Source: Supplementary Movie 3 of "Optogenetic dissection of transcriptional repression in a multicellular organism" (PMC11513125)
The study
In living Drosophila melanogaster embryos, the authors use light to change the nuclear level of the zinc-finger repressor Knirps while filming transcription from an even-skipped (eve) stripe 4+6 enhancer reporter.

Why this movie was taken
It compares three illumination conditions side by side in nuclear cycle 14: WT (left, no optogenetic light), LOW (middle) and HIGH (right) 458 nm blue light, begun at about 12 min and kept on. Knirps carries a LlamaTag and a LEXY domain, designed to expose a nuclear export signal in blue light. Green is EYFP, which binds the LlamaTag and reports Knirps; magenta spots are active eve 4+6 reporter loci (MCP-mCherry on MS2 nascent RNA). MCP-mCherry also carries a nuclear localization signal. Confocal z-stacks, 20 s apart; the clock counts minutes from the start of nuclear cycle 14, 15:00 to 29:20. Scale bar 15 µm.

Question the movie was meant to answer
How do nuclear Knirps signal and the number and brightness of eve 4+6 transcription spots compare over time between the three light conditions?

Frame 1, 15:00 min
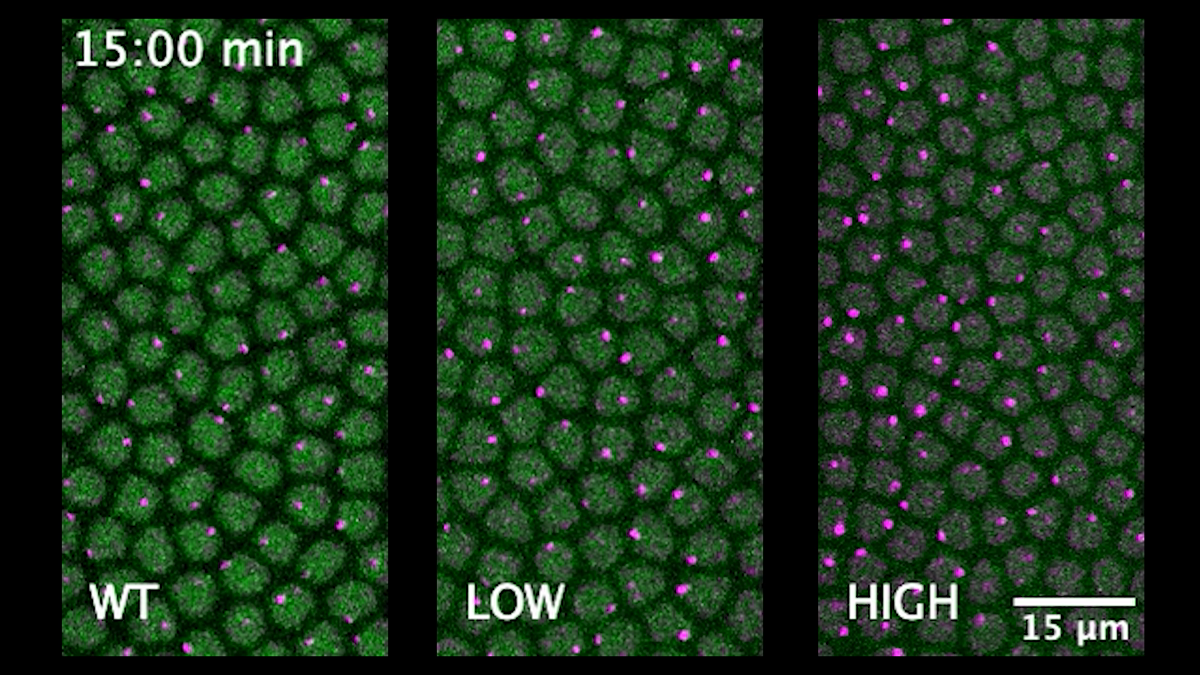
These are nuclei of the early *Drosophila* embryo in nuclear cycle 14, a single layer beneath the surface, normally enclosed by new membranes during this cycle. From other work, activators drive the eve 4+6 enhancer broadly, while Knirps, a short-range repressor made in the future abdomen, binds it and silences the region between stripes 4 and 6. Here the LlamaTag on Knirps captures EYFP, so nuclear EYFP reports repressor, and each MCP-mCherry spot is a reporter locus where polymerases are making MS2 RNA. Blue light should unfold LEXY, expose its export signal and send Knirps to the cytoplasm; in other fly embryos LEXY empties nuclei with a half-time of 30 s or less (PMC8387026). The experiment tests how much nuclear repressor this enhancer needs to shut off.

About three minutes into illumination, Knirps already differs between conditions. In displayed intensity, nuclear EYFP is about 2.6 times the surrounding cytoplasm in WT, 1.9 times in LOW and 1.5 times in HIGH, so HIGH nuclei are depleted of Knirps, not empty. Most WT nuclei still carry a spot, usually one and often faint, so repression is incomplete, probably because Knirps is still accumulating. LOW and HIGH both have brighter spots. In HIGH they are densest toward the side where nuclear EYFP is lowest. This is consistent with early derepression, although these are separate embryos and their pre-light state is not shown.

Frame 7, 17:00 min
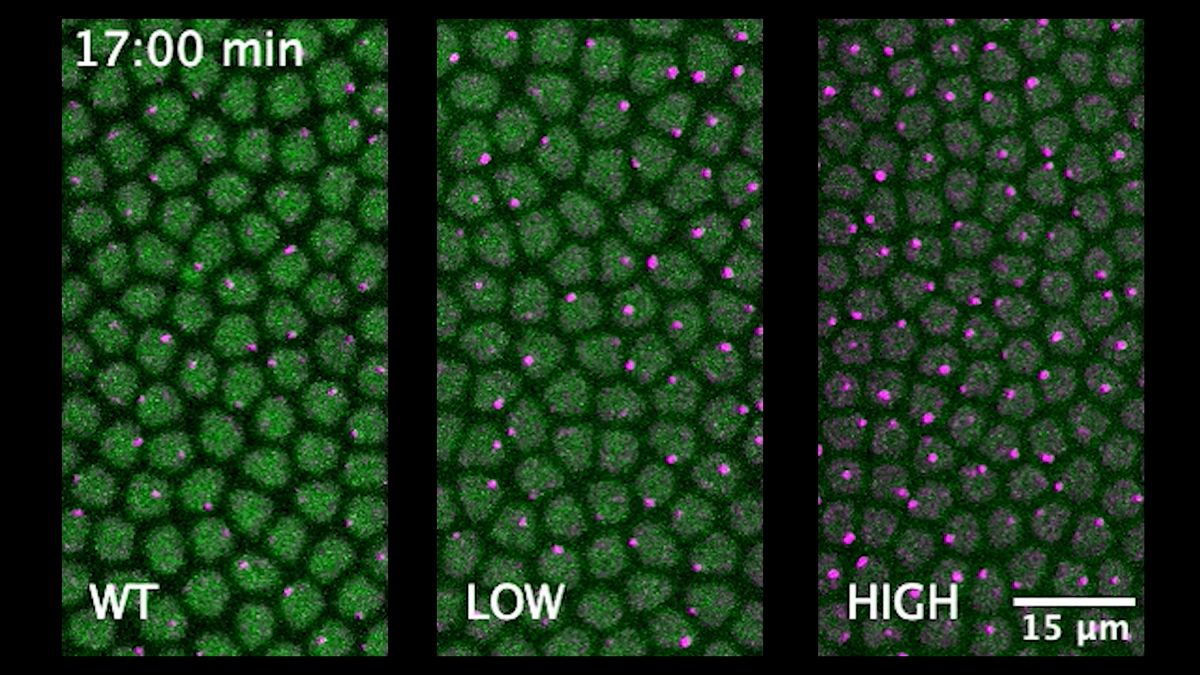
Repression is gaining ground where Knirps stays nuclear. In WT, nuclear EYFP climbs by about 8% over these two minutes, so repressor is still accumulating, while reporter loci fade over successive frames: many nuclei that carried a spot now show a faint one or none. The loss is piecemeal, with neighbouring nuclei at similar Knirps levels differing, as expected if each locus shuts off by chance rather than in step. Because polymerases already on the gene must finish and release their RNA, each spot probably fades a minute or more after initiation drops.

LOW nuclei hold intermediate Knirps, which rises by a similar fraction, and are also losing spots, yet many remaining loci are still bright. Partial export therefore seems to weaken repression without abolishing it, perhaps leaving fewer loci active rather than dimming all equally.

HIGH nuclei stay low in Knirps, which rises only slightly, and transcription there is still increasing: the number of clear loci grows by roughly a sixth. Most of the gain comes where loci were sparse, so bright spots, earlier concentrated in one part of the field, are now more evenly spread, consistent with derepression reaching more nuclei.

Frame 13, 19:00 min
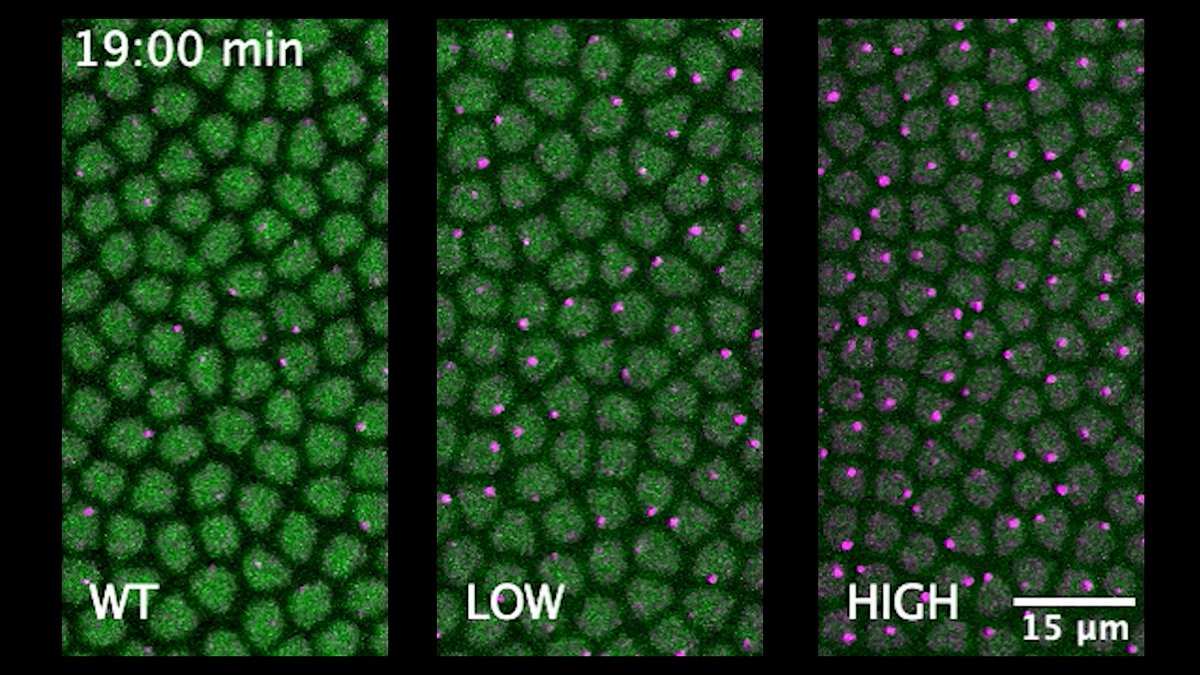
Repression in WT is spreading quickly but is not complete. Nuclear Knirps rises by another 8% or so, and the number of clear loci falls by about half in two minutes, leaving roughly a third of nuclei with a detectable spot, mostly dim. They do not go quiet together: one bright locus holds its signal for about a minute and then dims over the next, while a neighbouring nucleus brightens briefly before fading. Gradual dimming fits polymerases finishing the gene after initiation falls, and the brief brightening suggests that partly repressed loci can still fire a burst. Knirps therefore probably makes bursts rarer before it stops them.

LOW loci hold their number, in contrast to WT. Nuclear Knirps is rising slowly but is still below its 15:00 WT level, and about as many nuclei carry clear spots as at 17:00. The typical spot is slightly dimmer, so initiation may be weakening at loci that stay on.

HIGH nuclei remain low in Knirps and keep bright spots throughout the field, as many as at 17:00. This sustained activity argues against a general stage-dependent shutdown of the enhancer as the cause of the WT loss, though the embryos differ.

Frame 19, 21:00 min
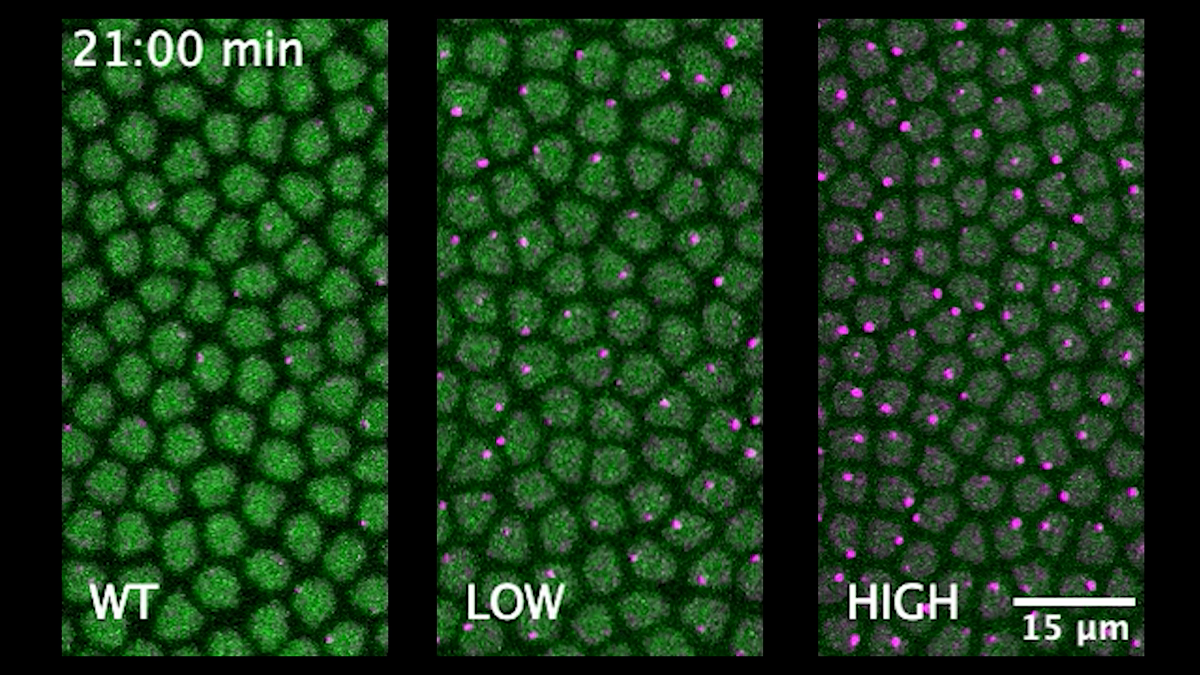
Knirps now holds most of the WT reporter silent, but the off state leaks. About half of the loci that were clear at 19:00 have dropped out, and most survivors are faint. One locus that was bright at 19:00 fades over about a minute. A nearby locus flickers: it is clear for less than a minute, nearly vanishes by 20:00 and is lit again at 21:00. A third nucleus keeps its spot throughout, dimming slightly; it holds about a tenth less EYFP than the average nucleus. Across the field, however, active and silent nuclei have almost the same EYFP, so differences in total nuclear Knirps do not obviously explain which loci are active. Chance binding of Knirps and activators at each enhancer probably matters more, allowing rare, weak bursts.

LOW loci keep a nearly constant number: many nuclei still carry a spot, though individual spots rise and fall and many are modest. Intermediate Knirps, still edging upward, may for now be in rough balance with the activators, giving partial output rather than simply delaying full shutoff.

HIGH nuclei remain low in Knirps and widely active. Some spots look slightly smaller than before, but there is no WT-like collapse, so continued export is still sustaining derepression.

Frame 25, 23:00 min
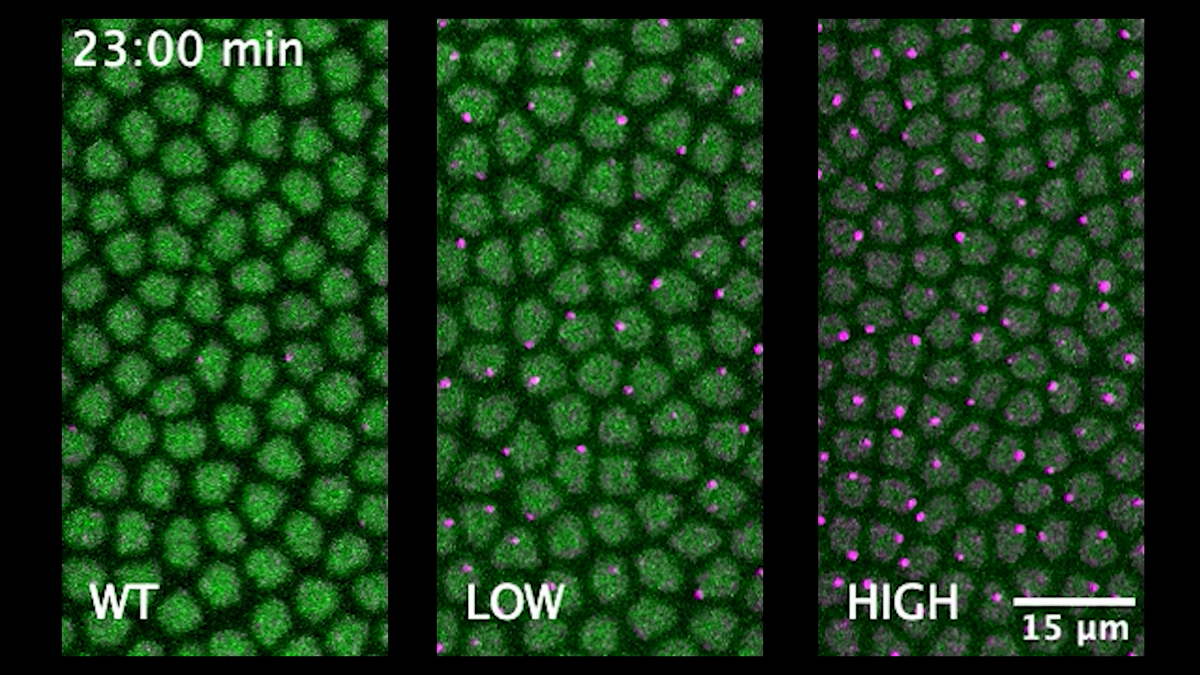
The LOW embryo now shows how partial repression works locus by locus: the reporter keeps switching while nuclear Knirps climbs slowly at an intermediate level. In one nucleus a locus goes from barely detectable to clearly bright within about a minute, and a few cells away another nucleus gains a strong spot, while nearby loci that were bright at 21:00 dim or vanish over one to two minutes. This turnover suggests that Knirps lowers the chance or length of bursts without locking the enhancer off. Losses slightly outnumber gains, so the balance suggested at 21:00 is drifting toward repression. Mean nuclear EYFP in LOW now equals that of WT at 17:00, when WT loci were shutting off, so the drift may simply reflect rising repressor.

WT loci are now almost all silent. The weak leak has shrunk to a few faint spots and one clear one, in the nucleus that was already persistent and slightly poorer in Knirps at 21:00, while Knirps continues to rise in the nuclei.

HIGH nuclei remain low in Knirps and widely active. Spots look somewhat sparser in places, which could reflect bursting, residual Knirps or waning activation; the count alone cannot separate these.

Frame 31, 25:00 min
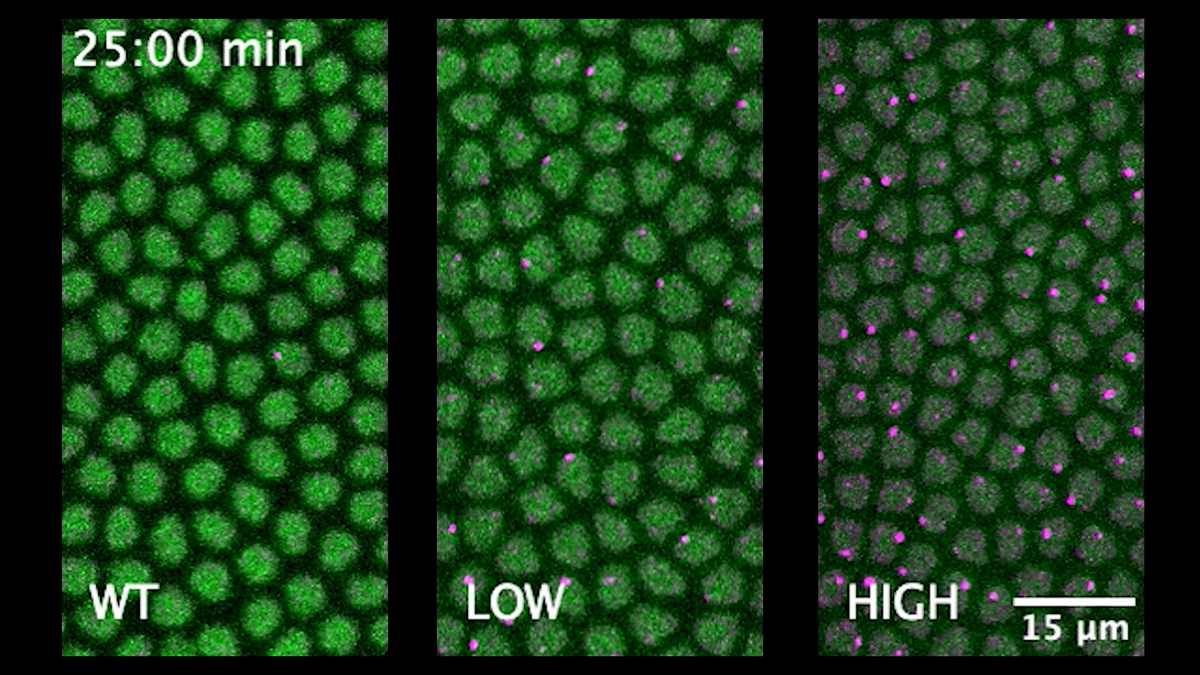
Rising Knirps is probably now winning in LOW: the reporter moves from active switching to a clear net shutdown. The number of bright loci falls by nearly half over these two minutes and the number of clearly visible ones by about a fifth, so many loci dim rather than vanish, although a few still hold bright signal. Nuclear EYFP has been climbing steadily and is now about 30% above its 15:00 value, higher than in WT when WT loci were shutting off. Accumulating repressor can therefore explain much of the loss, and weakening activators could let the same Knirps dose repress better. The balance I proposed at 21:00 was temporary.

WT stays nearly silent, but the one persistent locus remains active throughout. Its nucleus has about 10% less EYFP than most neighbours, so local Knirps level may contribute to leakiness after all. It cannot be the whole cause, because an adjacent, similarly dim nucleus is silent. Nearby, another locus brightens for about a minute, then fades by 25:00, a brief escape from repression.

HIGH nuclei remain lowest in Knirps, though it is rising there too, and widely active. Their spots thin only modestly across the field, which leaves room for some waning activation but not a LOW-like loss.

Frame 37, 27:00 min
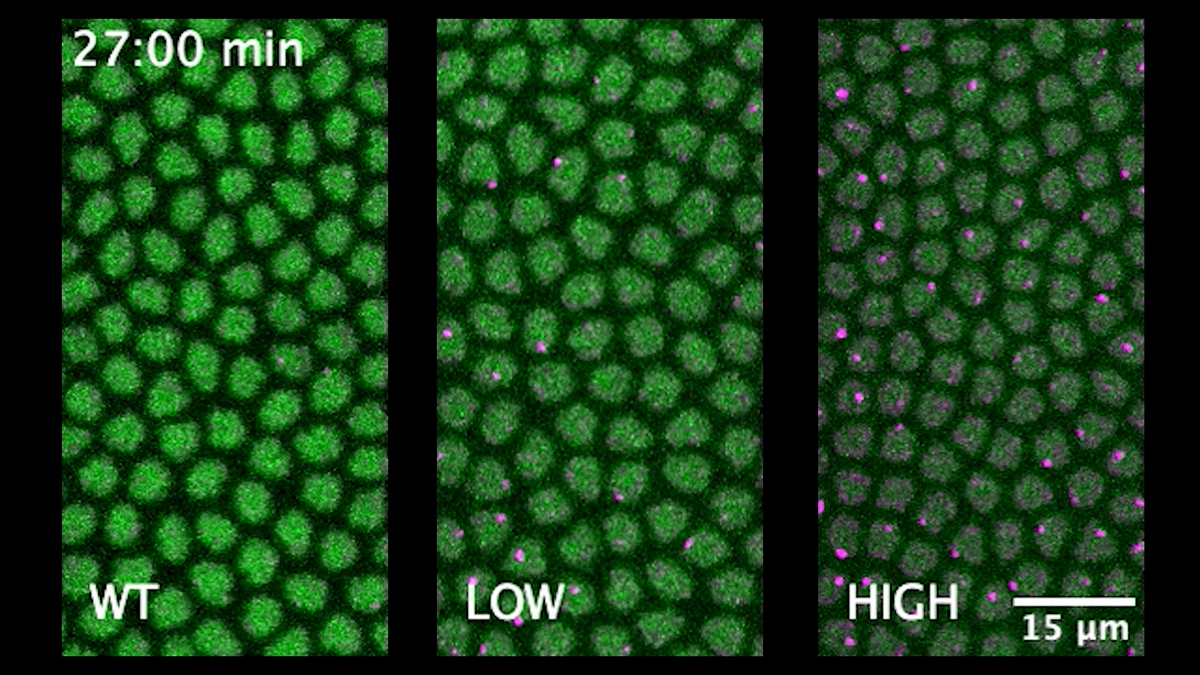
HIGH now begins to divide its field: loci in the middle fall by nearly half in two minutes, while those toward both sides hold their number, and a crowded group of bright loci thins. Nuclear EYFP in HIGH, still the lowest of the three, is highest from the middle toward one side and has crept up by about a quarter since 15:00. Residual Knirps may therefore be starting to repress where it is most abundant; waning activation becomes more plausible too, and bursting could contribute.

The LOW embryo is still switching its reporter on, so the net shutdown at 25:00 has slowed rather than run to silence. One locus stays bright for the full two minutes. The locus in a nearby nucleus holds for about 40 seconds, then fades out over the next minute. Meanwhile at least two quiet nuclei gain clear spots and keep them for a minute or more. Gains nearly offset losses among the brightest loci, though the total still slips as nuclear Knirps rises. Intermediate Knirps probably leaves the enhancer able to reopen, but for only a minority of nuclei at any moment.

In WT, nuclear Knirps keeps rising. The persistent leaky locus fades to a faint spot, and an adjacent nucleus lights weakly for about a minute and fades, leaving the field virtually silent.

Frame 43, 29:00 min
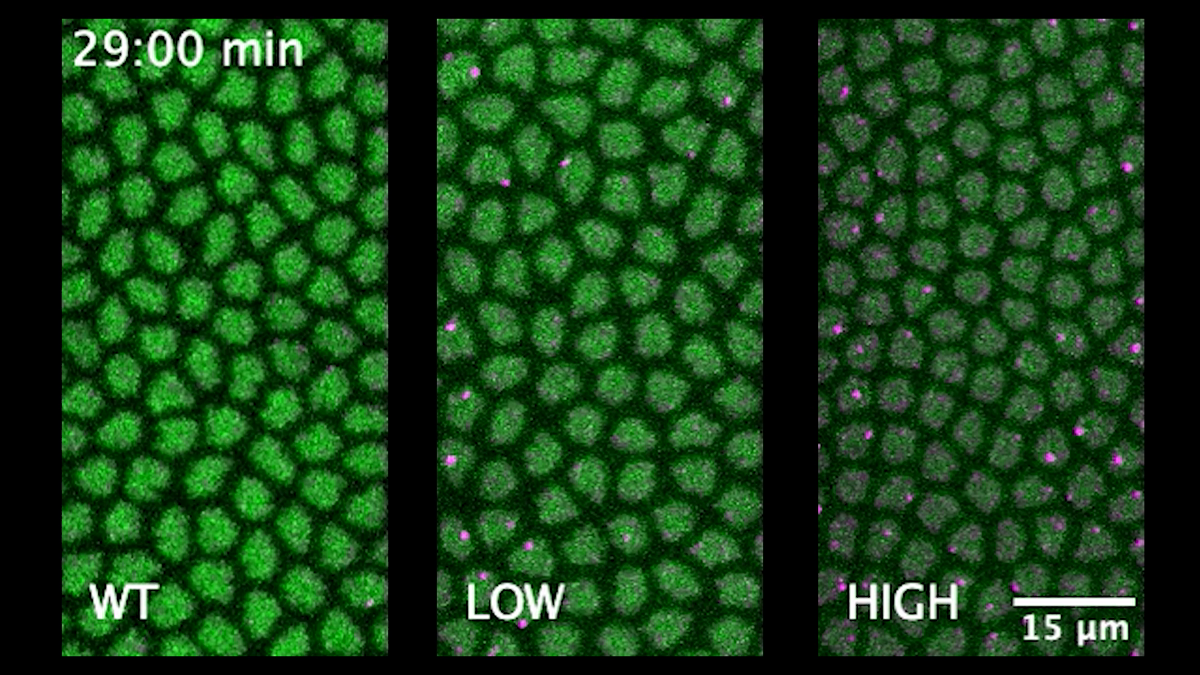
The reporter is now losing output even where Knirps is lowest. In HIGH, bright loci are clearly fewer than at 27:00. The middle of the field, which thinned before 27:00, stays sparse, while active nuclei persist toward both sides. Nuclear EYFP has risen in HIGH by about 30% since 15:00, so export has not fully held Knirps down, and residual Knirps or another repressor may act more strongly mid-field. Yet HIGH nuclei still hold less EYFP than WT nuclei did at 15:00, when most of those carried a spot, so Knirps alone probably does not explain the loss; activators are probably waning too. My 19:00 argument still applies to the early WT collapse, but a stage-dependent decline may explain part of the later LOW loss.

LOW loci keep switching as nuclear Knirps rises, but losses win and about a third of the clear loci go. One bright locus fades over about a minute and its neighbour goes quiet soon after, while two nearby nuclei turn on and remain active to 29:00. Much of the field is silent, with many remaining active nuclei along one side, so position may influence which loci reopen.

WT stays Knirps-rich and almost silent, with only a faint trace of signal. The order HIGH, LOW, WT therefore persists, and because both HIGH and LOW are declining, the gap between them stays about the same.

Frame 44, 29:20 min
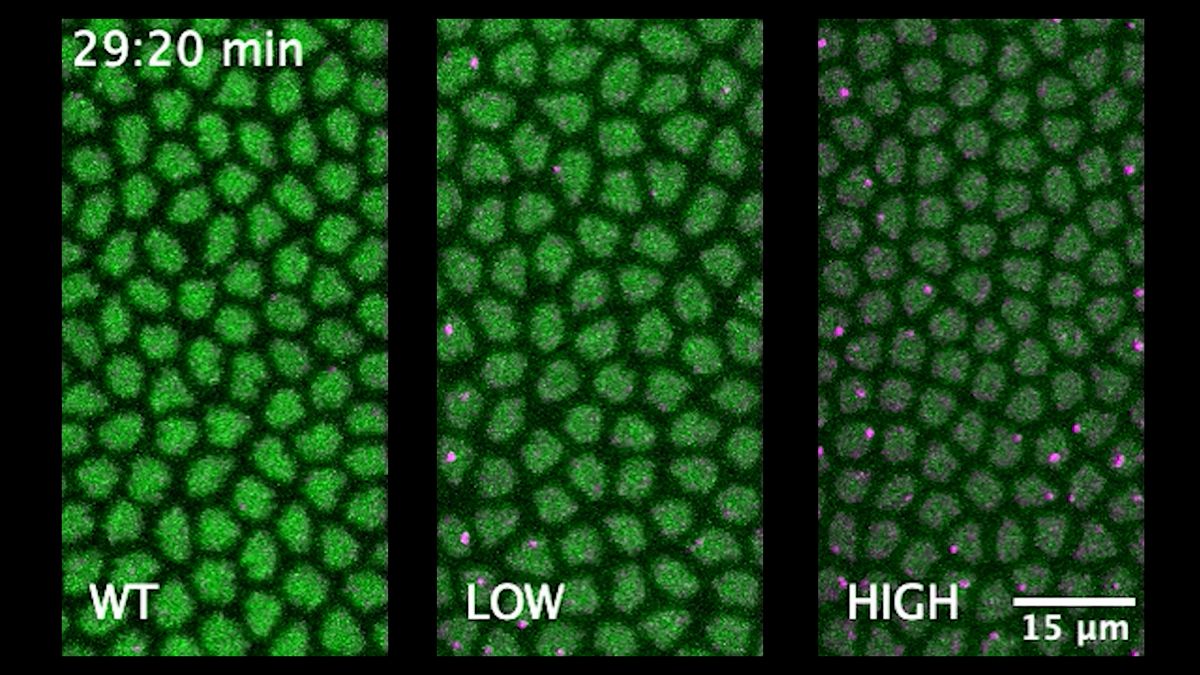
The three embryos end with the reporter ranked inversely to nuclear Knirps, and 20 seconds is too short to change that order. In LOW, at least three loci dim together with no visible change in their nuclear EYFP: one drops from bright to a trace, and two others weaken sharply. At least four loci along one side stay bright. A loss this fast could mean that a small group of polymerases finished together after a burst, but a single interval cannot separate this from movement of the locus or measurement noise.

HIGH nuclei remain lowest in Knirps. Many of their bright loci persist, mainly toward the sides; some brighten but somewhat more weaken, so bursting continues while the slow decline probably does too. WT nuclei stay Knirps-rich, with only faint traces.

Across the movie, Knirps dose mainly sets how many loci remain active and how soon they fall silent. That dose was not fixed: nuclear EYFP rose throughout in all three embryos. The late HIGH decline, at a Knirps level that WT and LOW loci had tolerated earlier, suggests that other inputs also limit output.

